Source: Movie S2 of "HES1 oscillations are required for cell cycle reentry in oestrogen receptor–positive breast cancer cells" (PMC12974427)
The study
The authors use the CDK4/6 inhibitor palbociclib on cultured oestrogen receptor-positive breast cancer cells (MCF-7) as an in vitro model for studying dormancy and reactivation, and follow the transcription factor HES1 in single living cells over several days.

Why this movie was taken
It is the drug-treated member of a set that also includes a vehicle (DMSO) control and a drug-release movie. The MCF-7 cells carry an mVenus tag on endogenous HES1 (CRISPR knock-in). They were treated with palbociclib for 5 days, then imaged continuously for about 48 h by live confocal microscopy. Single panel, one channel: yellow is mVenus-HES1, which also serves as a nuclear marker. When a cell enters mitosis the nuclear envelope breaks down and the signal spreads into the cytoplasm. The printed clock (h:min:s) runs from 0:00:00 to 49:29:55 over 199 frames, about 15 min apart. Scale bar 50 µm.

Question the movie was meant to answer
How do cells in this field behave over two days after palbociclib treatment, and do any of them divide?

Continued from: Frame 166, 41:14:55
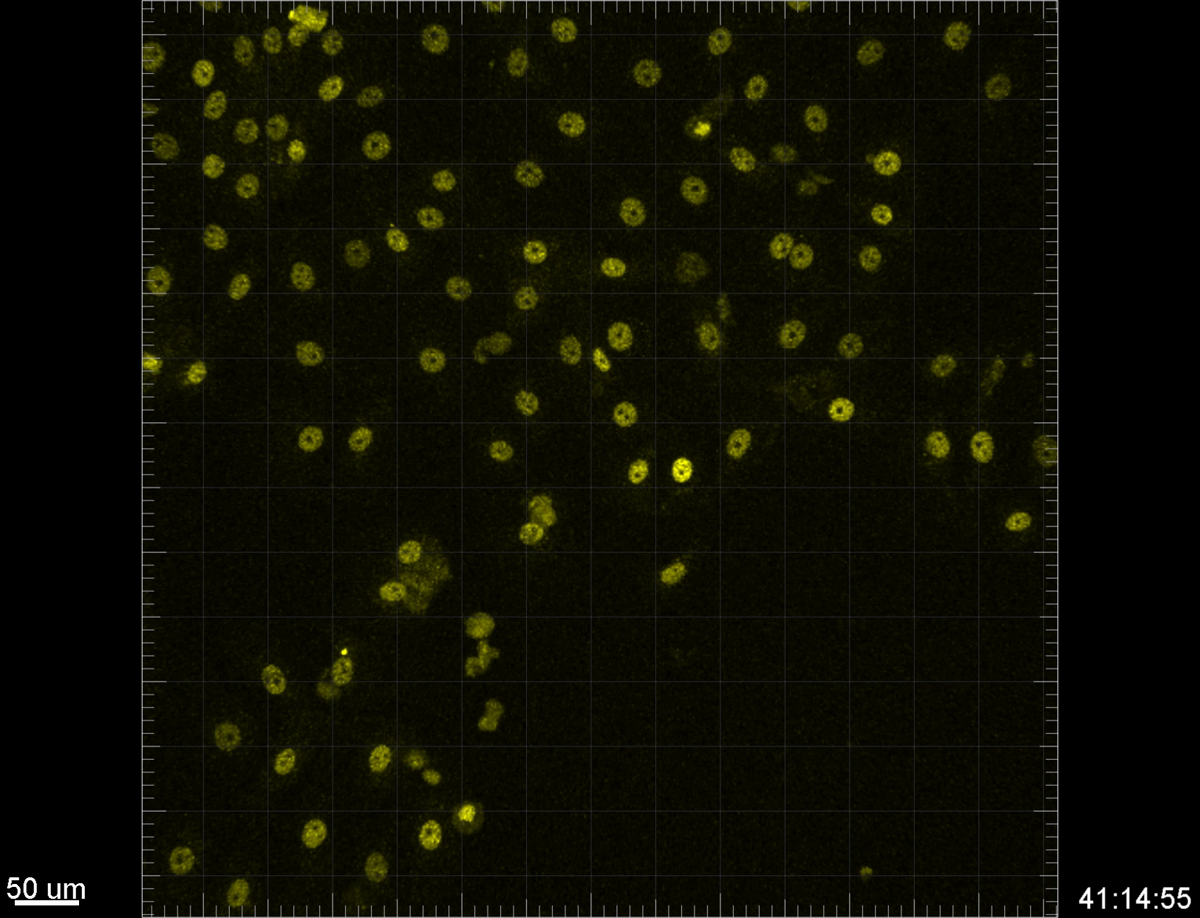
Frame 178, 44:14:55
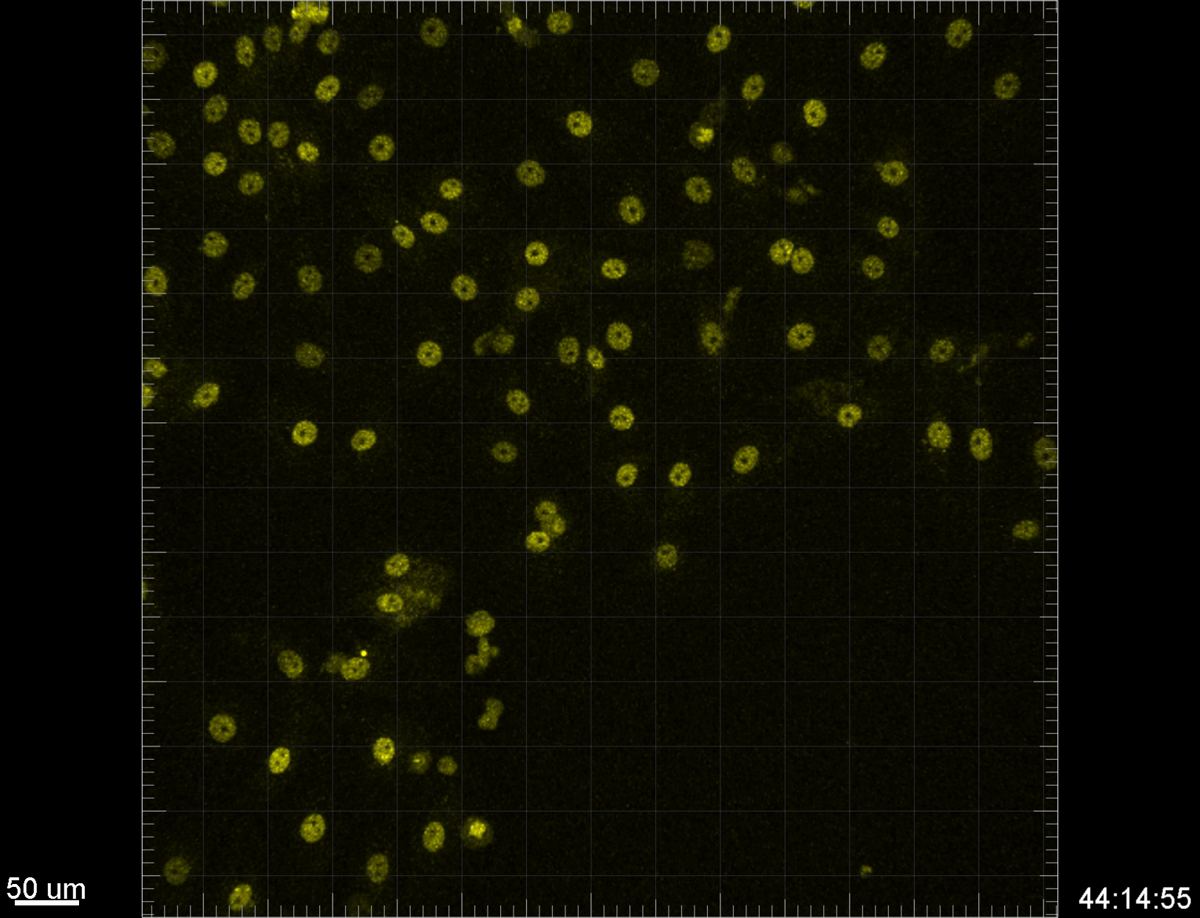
The lower-edge HES1 surge ends as others begin, so the arrested cells are still regulating this protein one by one. The nucleus that led the field fades from about 42:15 to an ordinary level by 43:15, and the one farther right that had been rising is already down by about 42:15. A nucleus just above them brightens from 42:15 to about 43:45, while a central one peaks near 42:15-42:45 and fades by 43:45. Their intact outlines again suggest synthesis against rapid turnover.

At the top, right of the crowded left group, a previously ordinary nucleus collapses to a bright core with diffuse mVenus-HES1 by 42:15, then shifts about 25-30 µm. It produces no daughters over two hours, so condensation and death are likelier than mitosis.

I see no second division. The narrow central nucleus stays confined and its brightness eases, which favours squeezing over early condensation. The isolated cell in the gap creeps back toward the sheet, its nucleus rounding and dimming.

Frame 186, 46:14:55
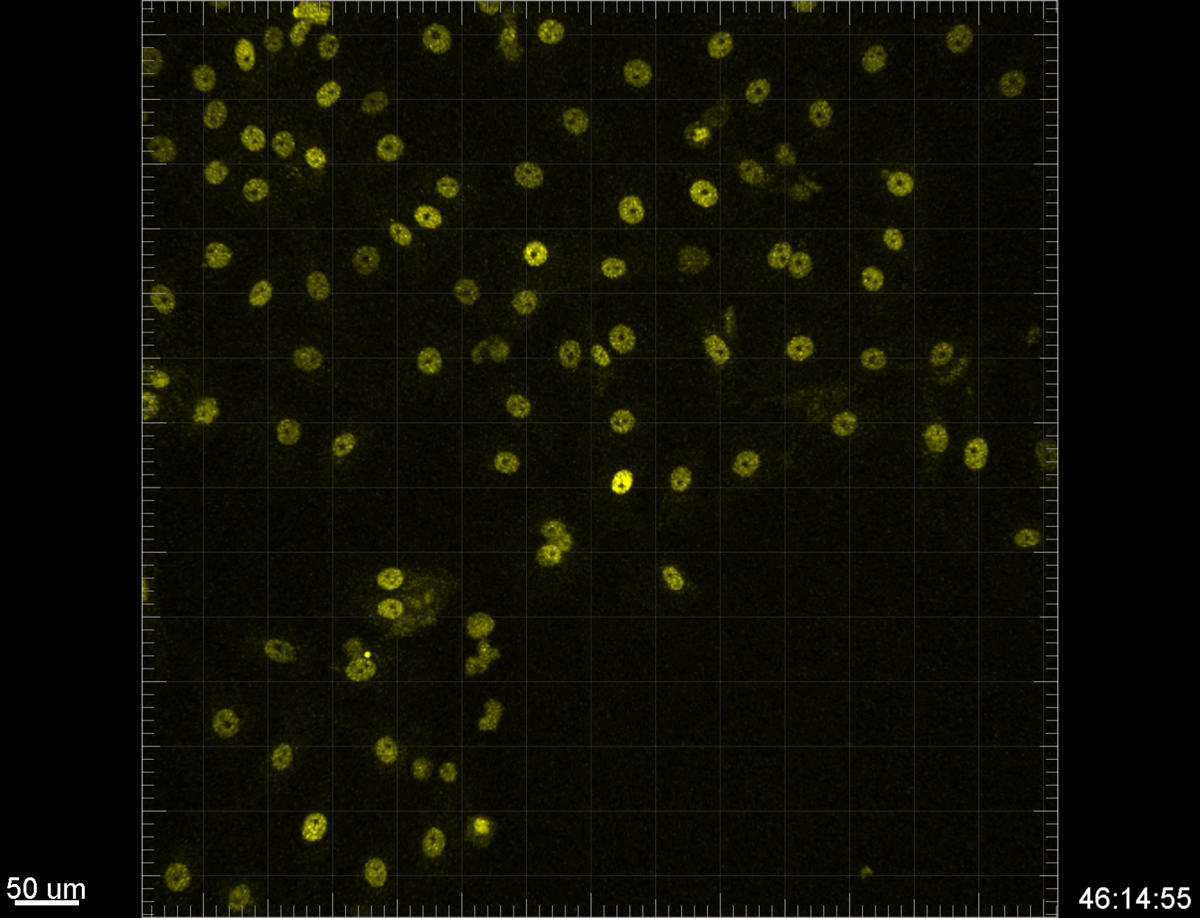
The arrested cells launch another round of independent HES1 surges, and I see no second division. A lower-edge nucleus changes little until 45:00, then gains mVenus-HES1 from 45:15 and is by far the brightest ordinary nucleus by 46:00. It is the same nucleus that peaked near 35:30 and 39:30, and earlier near 22:00 and 30:15. One arrested cell has therefore fired repeatedly at intervals of roughly four to eight hours, which fits recurrent bursts of synthesis but not a regular clock. Its sharp outline argues against envelope breakdown. A nucleus in the sheet's centre climbs more gradually, while one to its left dims, as does another nearer the left part of the lower edge, so synthesis and turnover remain out of step between cells.

At the top, the collapsed nucleus loses its bright core and leaves a fainter, elongated patch without daughters, which further favours death. The isolated cell in the gap reverses course, moving nearly 20 µm away from the sheet as its nucleus narrows, so motility persists under arrest.

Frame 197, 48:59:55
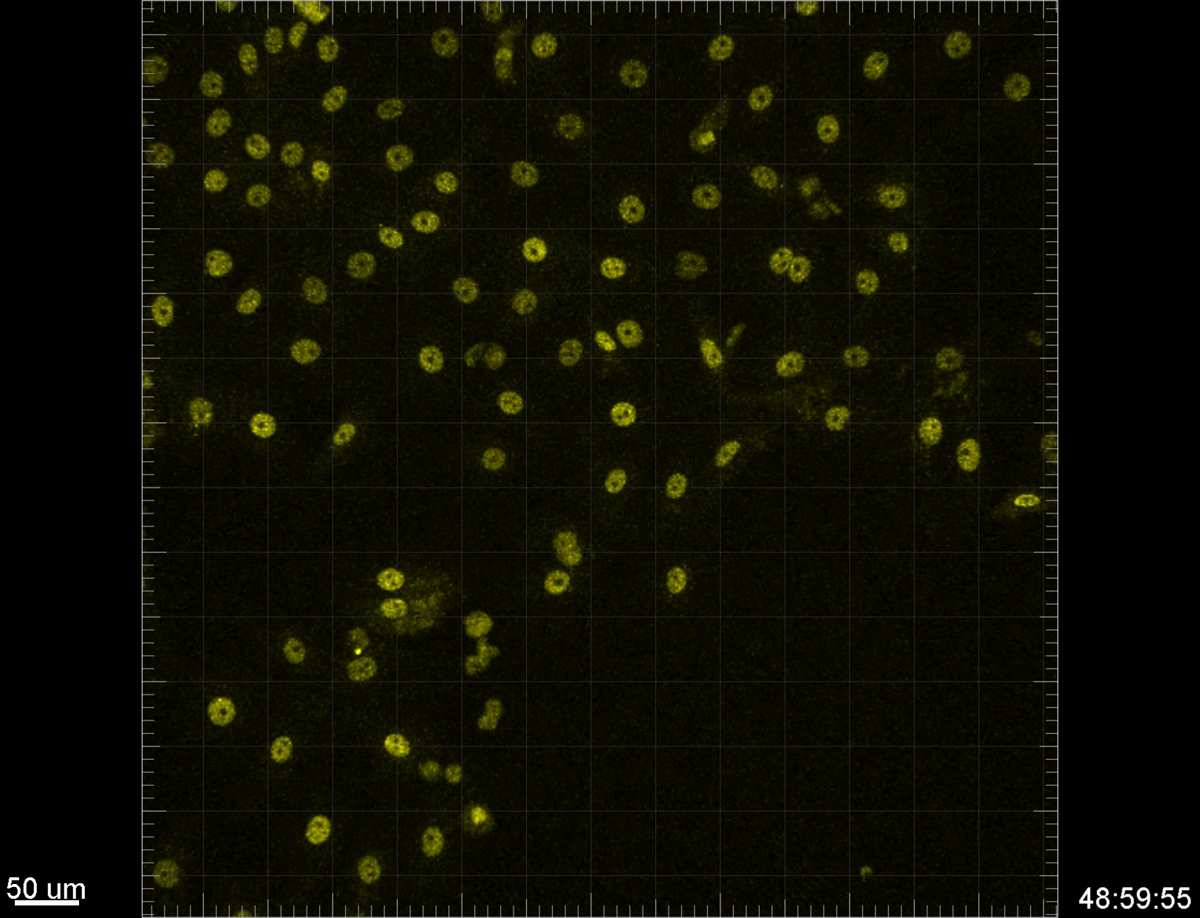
The palbociclib arrest holds nearly to the end: I see no second division, and the movie's tally stays at one presumed escape among about a hundred cells, with HES1 still pulsing in many others. The lower-edge surge stays high until about 47:15, then falls to an ordinary level by 48:30. A nucleus in the sheet's centre, already rising, peaks around 46:45-47:30 and eases by 49:00, as the nucleus just above the lower-edge one and several in the left and lower-left cells brighten. These staggered changes again fit synthesis bursts against rapid turnover.

One far-right edge cell needs watching. Its nucleus abruptly becomes narrow and bright by 47:15, the cell shifts roughly 30 µm, and faint diffuse signal flanks it. The nucleus keeps an intense, confined shape for nearly two hours without daughters, so squeezing during migration or early condensation is likelier than mitosis.

A nucleus in the overlapping group below the sheet pulls free by 48:30, its outline intact, which fits migration.

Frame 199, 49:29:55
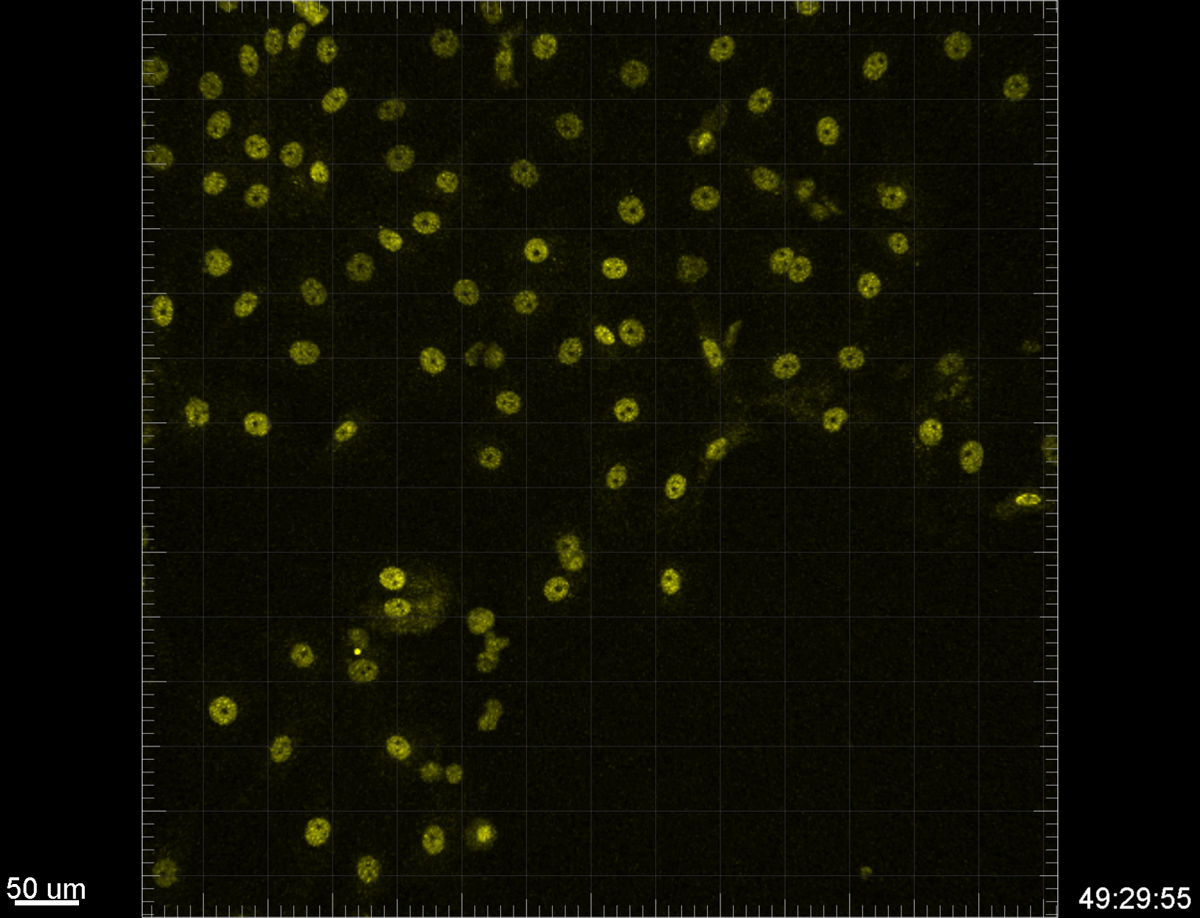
The population ends the movie as it began, as mostly single interphase nuclei, with no new division in the last half hour. HES1 still shifts cell by cell: mVenus-HES1 fades in a nucleus near the left part of the sheet's lower edge and in one in the sheet's centre, while it rises modestly in another lower-edge nucleus. The narrow, bright far-right nucleus stays confined without daughters, so mitosis remains unlikely, though the movie stops before separating squeezing from condensation. The lower-left haloed cell drifts about 13 µm and still has not split.

Over 49 hours, I found one probable division among about a hundred cells, where cycling MCF-7 cells would typically have doubled at least once. Palbociclib therefore probably holds nearly all of them before S phase, while HES1 turnover and migration continue. The arrest is regulated quiet rather than shutdown. Whether HES1 dynamics maintain it, and whether it reverses, needs the vehicle and drug-release movies.

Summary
Palbociclib blocks CDK4/6, keeping RB active and E2F off. After five days of drug, somewhat more than a hundred MCF-7 cells start this movie with intact interphase nuclei, and nearly all still look that way at 49:29:55. Nuclei away from the field's edges stay at about 110-120 throughout; in the vehicle control they rise from about 220 to 630, arrivals included. The arrest leaves much physiology running. mVenus-HES1 rises and falls independently in single cells, typically about twofold, as rapid turnover and self-repression would predict. One lower-edge nucleus, for example, peaks near 22:00, 30:15, 35:30, 39:30 and 46:30 and returns to ordinary levels between. Cells also migrate: one crawls about 70 µm into the gap by 16:30, and the sheet loosens and spreads into open space.

A few cells leave this state. An upper-left nucleus dissolves around 32:45, its diffuse signal contracts, and two small nuclei form by 34:15: a division. Others collapse into bright cores with diffuse signal (about 15:45-17:15, 31:45 and 42:15) or lose their nuclei abruptly and leave only faint signal (8:00, 25:15, and a touching pair at 28:30), probably by rupture or death. Two haloed cells last from the first frame without splitting.

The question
Most cells stay as single interphase nuclei, move about and vary their HES1, while a few probably die. One clearly divides, taking about an hour and a half from envelope breakdown to daughter nuclei, which settle as textured nuclei by 39:15. Checking each interior nucleus that vanished or newly appeared gave no second division. The two nuclei together near the left margin at 41:14:55 are not daughters: one was already there and the other entered from outside the field. A division at the edge or in an overlapping group could still be missed. The movie shows that division is rare, and the vehicle control shows that these cells otherwise multiply under the same imaging. It cannot establish G1 arrest or reversibility.

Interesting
1. HES1 surges persist under arrest without coordination. Across 77 nuclei followed for most of the movie, changes in different cells are essentially uncorrelated, and no regular rhythm of a few hours stands out; the analysis removed slow trends, so a daily cycle is untested. The lower-edge pair alternates around 40:00-41:00 but rose together near 30:00 and 36:00, which argues against Notch-driven alternation. I am confident in the asynchrony. A constitutive nuclear marker, with and without a γ-secretase inhibitor, would test coupling properly.

2. Nuclei grow and their dark patches deepen under drug. Median nuclear area rises from about 230 to 290 µm², and the darkest patch falls from about 0.83 to 0.56 of the nuclear signal, with little change in the vehicle control. Nucleoli may be merging or enlarging as cells grow without dividing. My confidence in the change is moderate to high, but in the nucleolar cause only moderate, because flattening could sharpen the same patches. Three-dimensional imaging of a nucleolar marker, rRNA synthesis and nuclear volume would test it.

3. Irregular diffuse signal is present in the lower-left cluster from 0:00:00. Separate diffuse bodies draw together and form one broad patch beside two intact nuclei by 41:14:55, which lasts to the end. It could be autofluorescent cytoplasm in flattened, senescent-like cells, or leaked HES1 from dying ones. My confidence is low. Untagged cells, HES1 antibody, and lipofuscin, β-galactosidase and death markers would separate these.

